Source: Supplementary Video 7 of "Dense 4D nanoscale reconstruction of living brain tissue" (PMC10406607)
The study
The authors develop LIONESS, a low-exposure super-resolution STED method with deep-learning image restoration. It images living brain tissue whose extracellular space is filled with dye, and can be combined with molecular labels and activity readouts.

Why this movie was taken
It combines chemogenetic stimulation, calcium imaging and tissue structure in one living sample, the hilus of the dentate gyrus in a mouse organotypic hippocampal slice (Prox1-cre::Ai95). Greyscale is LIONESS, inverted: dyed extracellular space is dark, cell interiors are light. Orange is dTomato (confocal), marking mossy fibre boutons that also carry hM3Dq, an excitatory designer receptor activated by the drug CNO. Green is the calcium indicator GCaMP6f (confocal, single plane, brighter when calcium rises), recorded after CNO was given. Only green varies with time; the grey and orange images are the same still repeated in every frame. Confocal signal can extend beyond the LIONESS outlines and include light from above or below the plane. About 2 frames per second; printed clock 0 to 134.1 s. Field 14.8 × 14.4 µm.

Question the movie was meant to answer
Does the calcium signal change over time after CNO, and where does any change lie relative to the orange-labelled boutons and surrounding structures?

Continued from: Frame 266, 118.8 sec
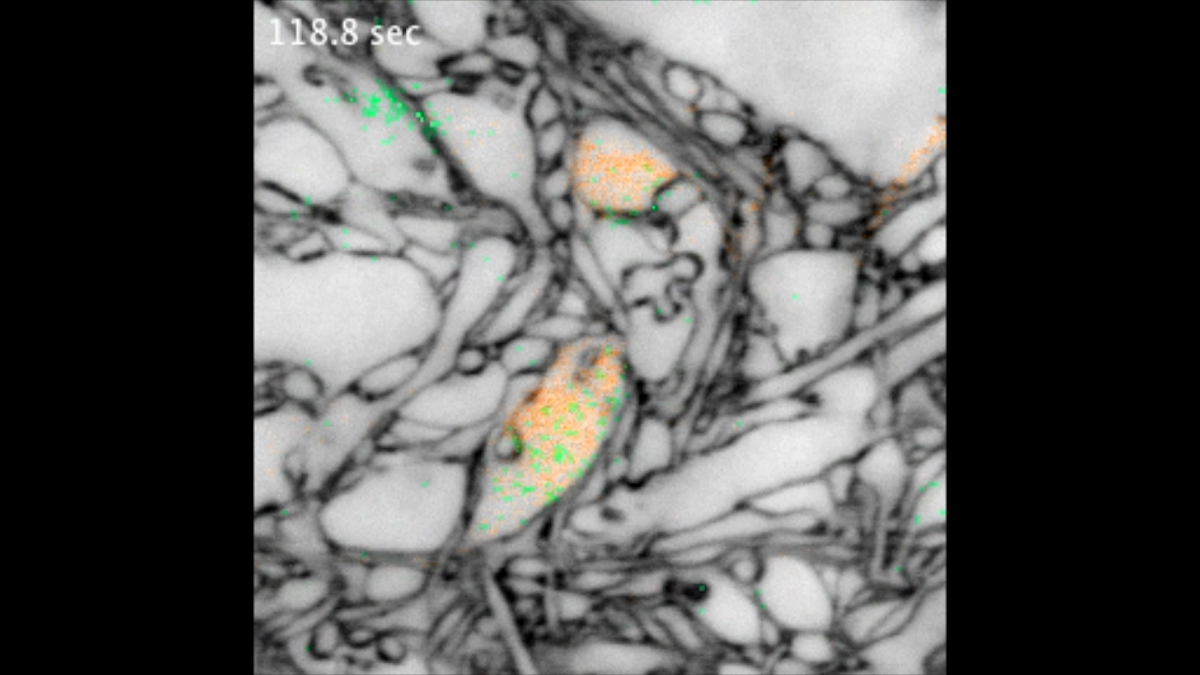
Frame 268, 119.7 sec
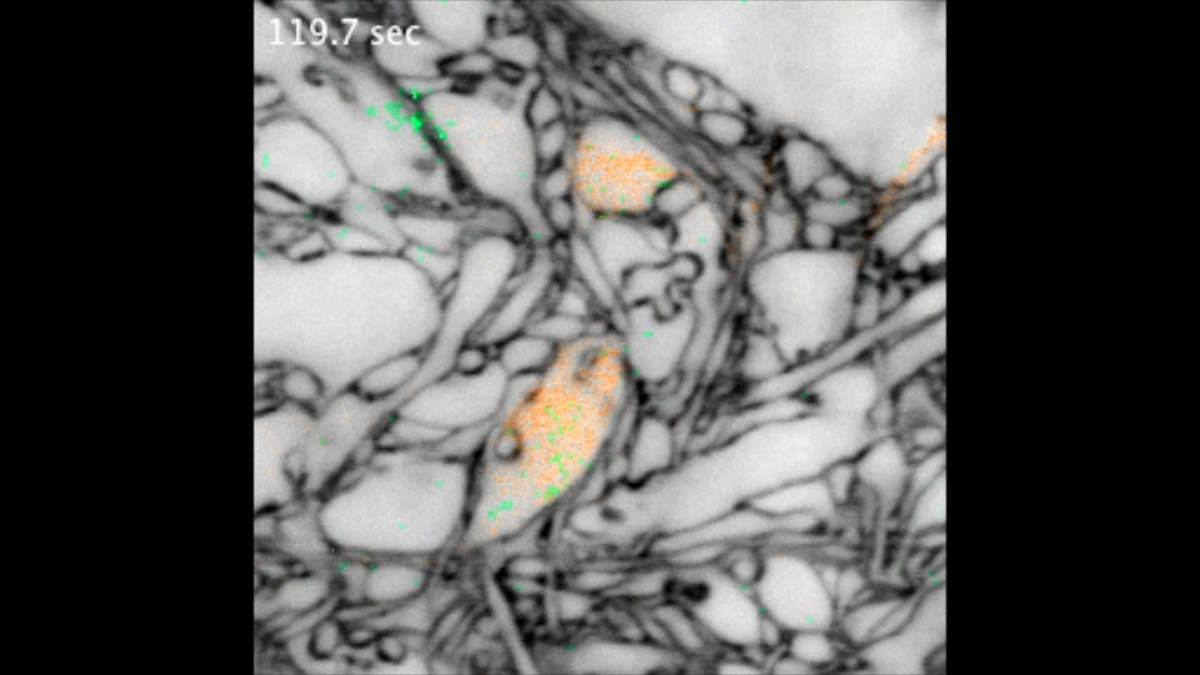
The larger mossy fibre bouton continues to lose calcium signal, so clearance now clearly exceeds entry about 12 s into this episode. Its GCaMP6f coverage more than halves between 118.8 and 119.7 s. The remaining clusters lie in the middle of the terminal and toward the tip nearer the indenting spine, while the opposite tip, sparse throughout this episode, is almost clear. Slower granule-cell spiking, or fading IP3-linked release, would let pumps and exchangers gain ground. With so few photons, the uneven remainder need not mean faster clearance at one end, and the rebounds of the first episode warn that the signal may partly recover.

The smaller bouton keeps scattered specks slightly above its resting number, which suits a brief response now nearly over.

The distant signal persists but thins, and is now densest near the cleft. Its apparent shifts are no larger than expected from so few specks, so an out-of-plane Prox1-lineage axon or bouton crossing the cleft at another depth remains the simplest source.

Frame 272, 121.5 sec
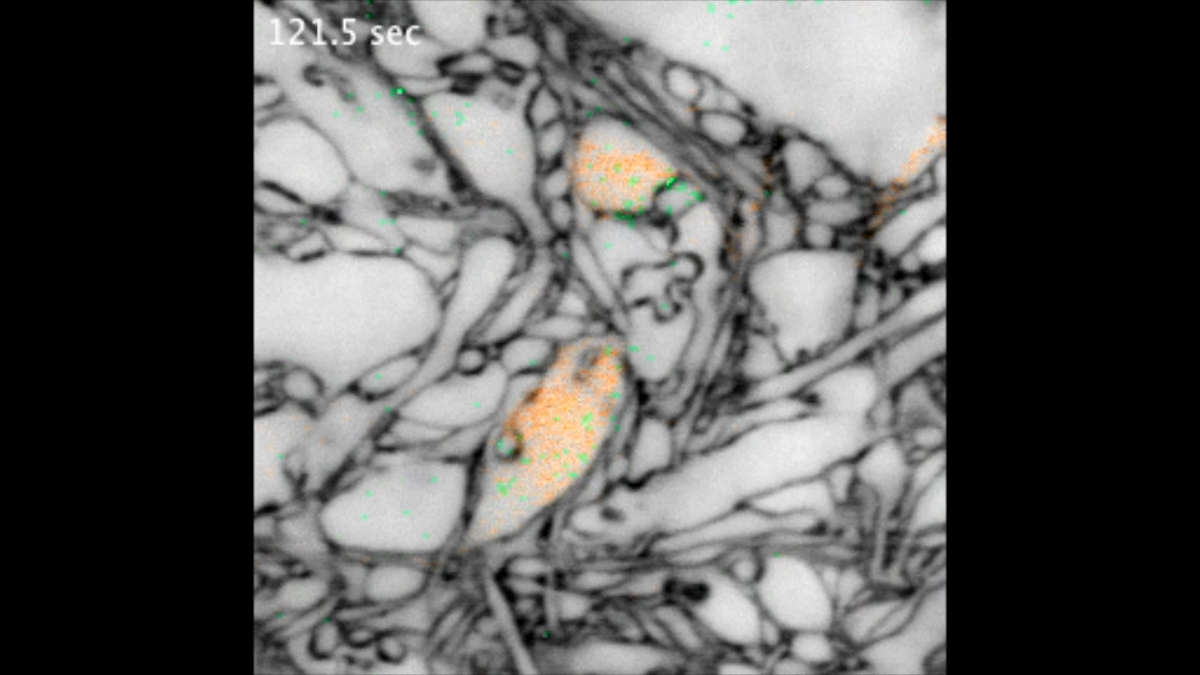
The smaller mossy fibre bouton appears to start a further calcium rise, only seconds after the last one ended. Its GCaMP6f is almost absent at 120.6 s, then small clusters appear by 121.5 s along its lower edge and the adjoining corner, the side that was densest at 117.0 s. Recurrence there would suit another granule-cell spike or two, but this is one frame. The signal crosses the cleft onto a small adjoining profile, so part of it may come from bouton volume, or another Prox1-lineage axon, just out of plane.

The larger bouton is still losing calcium, though unevenly: clusters regain some density mid-terminal at 120.6 s before thinning to scattered groups by 121.5 s. About 13 s into the episode, clearance probably exceeds a weakening entry. Specks over the spine are again most simply out-of-plane bouton signal.

The distant signal beside the cleft fades in two steps to a few specks, so that source, probably a Prox1-lineage axon or bouton, seems to be recovering after about 8 s of activity.

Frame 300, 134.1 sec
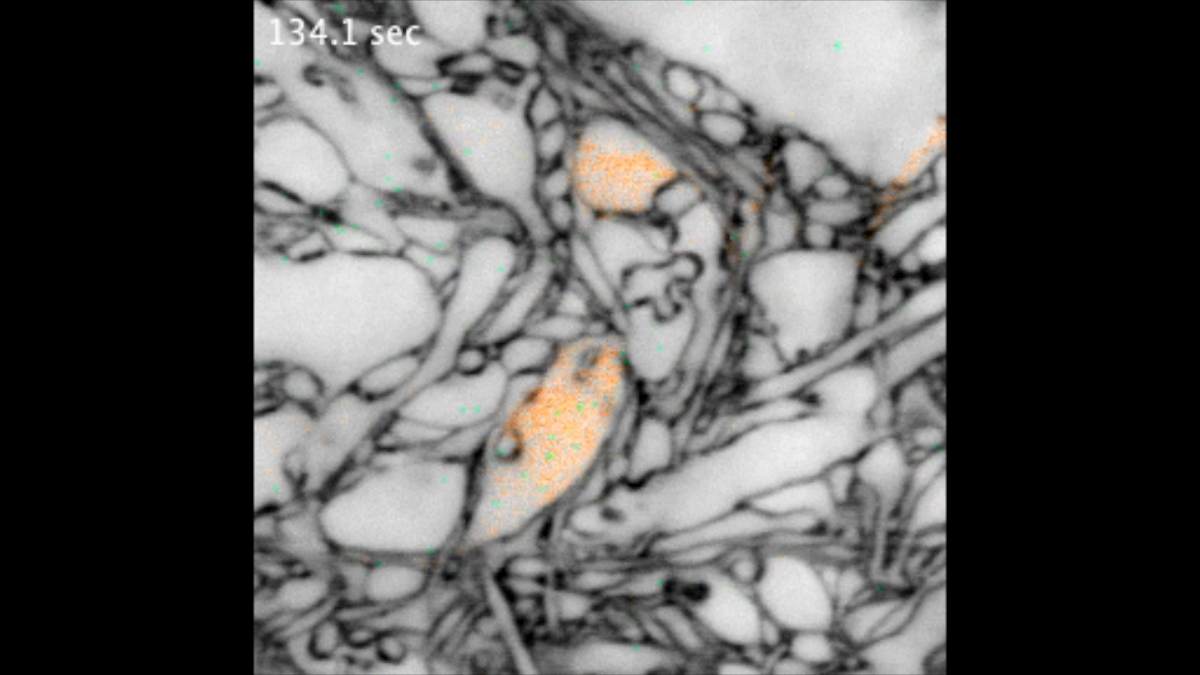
The larger mossy fibre bouton is ending its second calcium episode, again with an uneven tail. Its GCaMP6f falls to a few specks by 123.3-125.1 s, rebounds through the terminal at 126.9 s, recovers more weakly at 129.6 s, then thins to scattered specks by 134.1 s, still just above rest. Each rebound lasts only a sample or two, and specks elsewhere do not rise with it, so a few late granule-cell spikes followed by prompt clearance fit well. The episode lasted over 20 s and broke up into late rebounds much like the first, so hM3Dq drive may favour prolonged spells of bursting separated by long pauses.

The smaller bouton's renewed rise is real: it strengthens to a maximum at 122.4 s, nearly vanishes at 124.2 s, partly returns at 125.1-126.0 s and is at rest from about 127 s. Repeated bouts over about 5 s suggest several spikes, and its separate timing still favours a different granule cell.

Both dTomato-marked boutons therefore respond after CNO, the smaller one late in each episode. The thin dTomato-marked profile shows no clear rise, while some unlabelled profiles do respond. Without a pre-CNO recording, the movie cannot show that CNO caused these rises.

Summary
Granule cells send mossy fibre axons into the hilus, where large boutons convert spikes into calcium entry and, normally, glutamate release. Here the dTomato-marked boutons also carry hM3Dq, which CNO should activate through Gq, probably making spiking easier. The larger bouton starts at low calcium (0.0 s), flickers from 10.8 s, rises sharply at 13.5 s and fills with GCaMP6f signal by 14.4 s. It clears unevenly, with fresh rises at 22.5 and 30.6 s, probably from renewed calcium entry against pumps and exchangers, and is at rest from about 35 s. It stays there for over a minute. A second rise begins at about 107-108 s, is dense by 108.9-109.8 s at about three-quarters of the first peak coverage, and fades, with a rebound at 126.9 s, to scattered specks by 134.1 s. The smaller bouton responds late in both episodes: faintly at about 22-30 s, clearly at 117.0-118.8 s, and again at 121.5-126 s. A third, thin dTomato-marked profile shows no clear rise. Unlabelled profiles are active too: one at the field's edge at both large onsets, slightly ahead of the bouton, a club-ended process at 112.5-113.4 s, and a distant cluster at about 113-122 s. Repeated granule-cell spiking explains the episodes best, but spikes were not recorded.

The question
The movie answers this partly. Calcium clearly changes over time after CNO: the larger bouton is near-empty at 0.0 s, dense at 14.4 s, at rest at 45.9 s, dense again at 109.8 s and nearly recovered at 134.1 s. The most prolonged rises stay largely within this dTomato-marked bouton, leaving the centre of the indenting spine mostly clear. The smaller bouton responds more briefly and about 9 s later in each episode, faintly in the first (peak 26.1 s) and more strongly in the second (117.0 s). dTomato does not predict activity one to one: the thin marked profile stays quiet, while unlabelled profiles change. At 117.0 s signal also straddles a cleft between unlabelled processes, probably from an axon or bouton out of plane. With no pre-CNO recording or receptor-free control, the movie cannot show that CNO caused the rises.

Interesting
1. The larger bouton alternates episodes of over 20 s with more than a minute of rest, and both episodes break up into rebounds as they end. hM3Dq may favour spells of repeated bursts rather than steady firing. The pattern is clear, but two episodes do not make a rhythm, and the cause is uncertain. Recording the parent granule cell during bouton imaging, then adding TTX or depleting stores with thapsigargin, would separate spiking from IP3-linked release.

2. Two dTomato-marked boutons a few micrometres apart differ in timing and strength, and the smaller one lags by about 9 s both times. They probably belong to different granule cells, the second recruited late; they may also differ in receptor or indicator level. I am fairly sure of the difference, less of the lag (two cases, the first faint). Tracing both axons in a LIONESS volume and measuring their responses to evoked spikes would test this.

3. Around the second episode, other profiles brighten in sequence: the edge process just before the larger bouton, the club-ended process at 112.5-113.4 s, the distant cluster from 113.4 s and the smaller bouton at 117.0 s. The edge process and the smaller bouton kept their order in both episodes; the club-ended process and the distant cluster rose clearly only in the second. This could be slow network recruitment or partly coincidence; confidence is low. Repeated multi-plane imaging, with and without glutamate-receptor blockers, would show whether the order recurs and needs transmission.

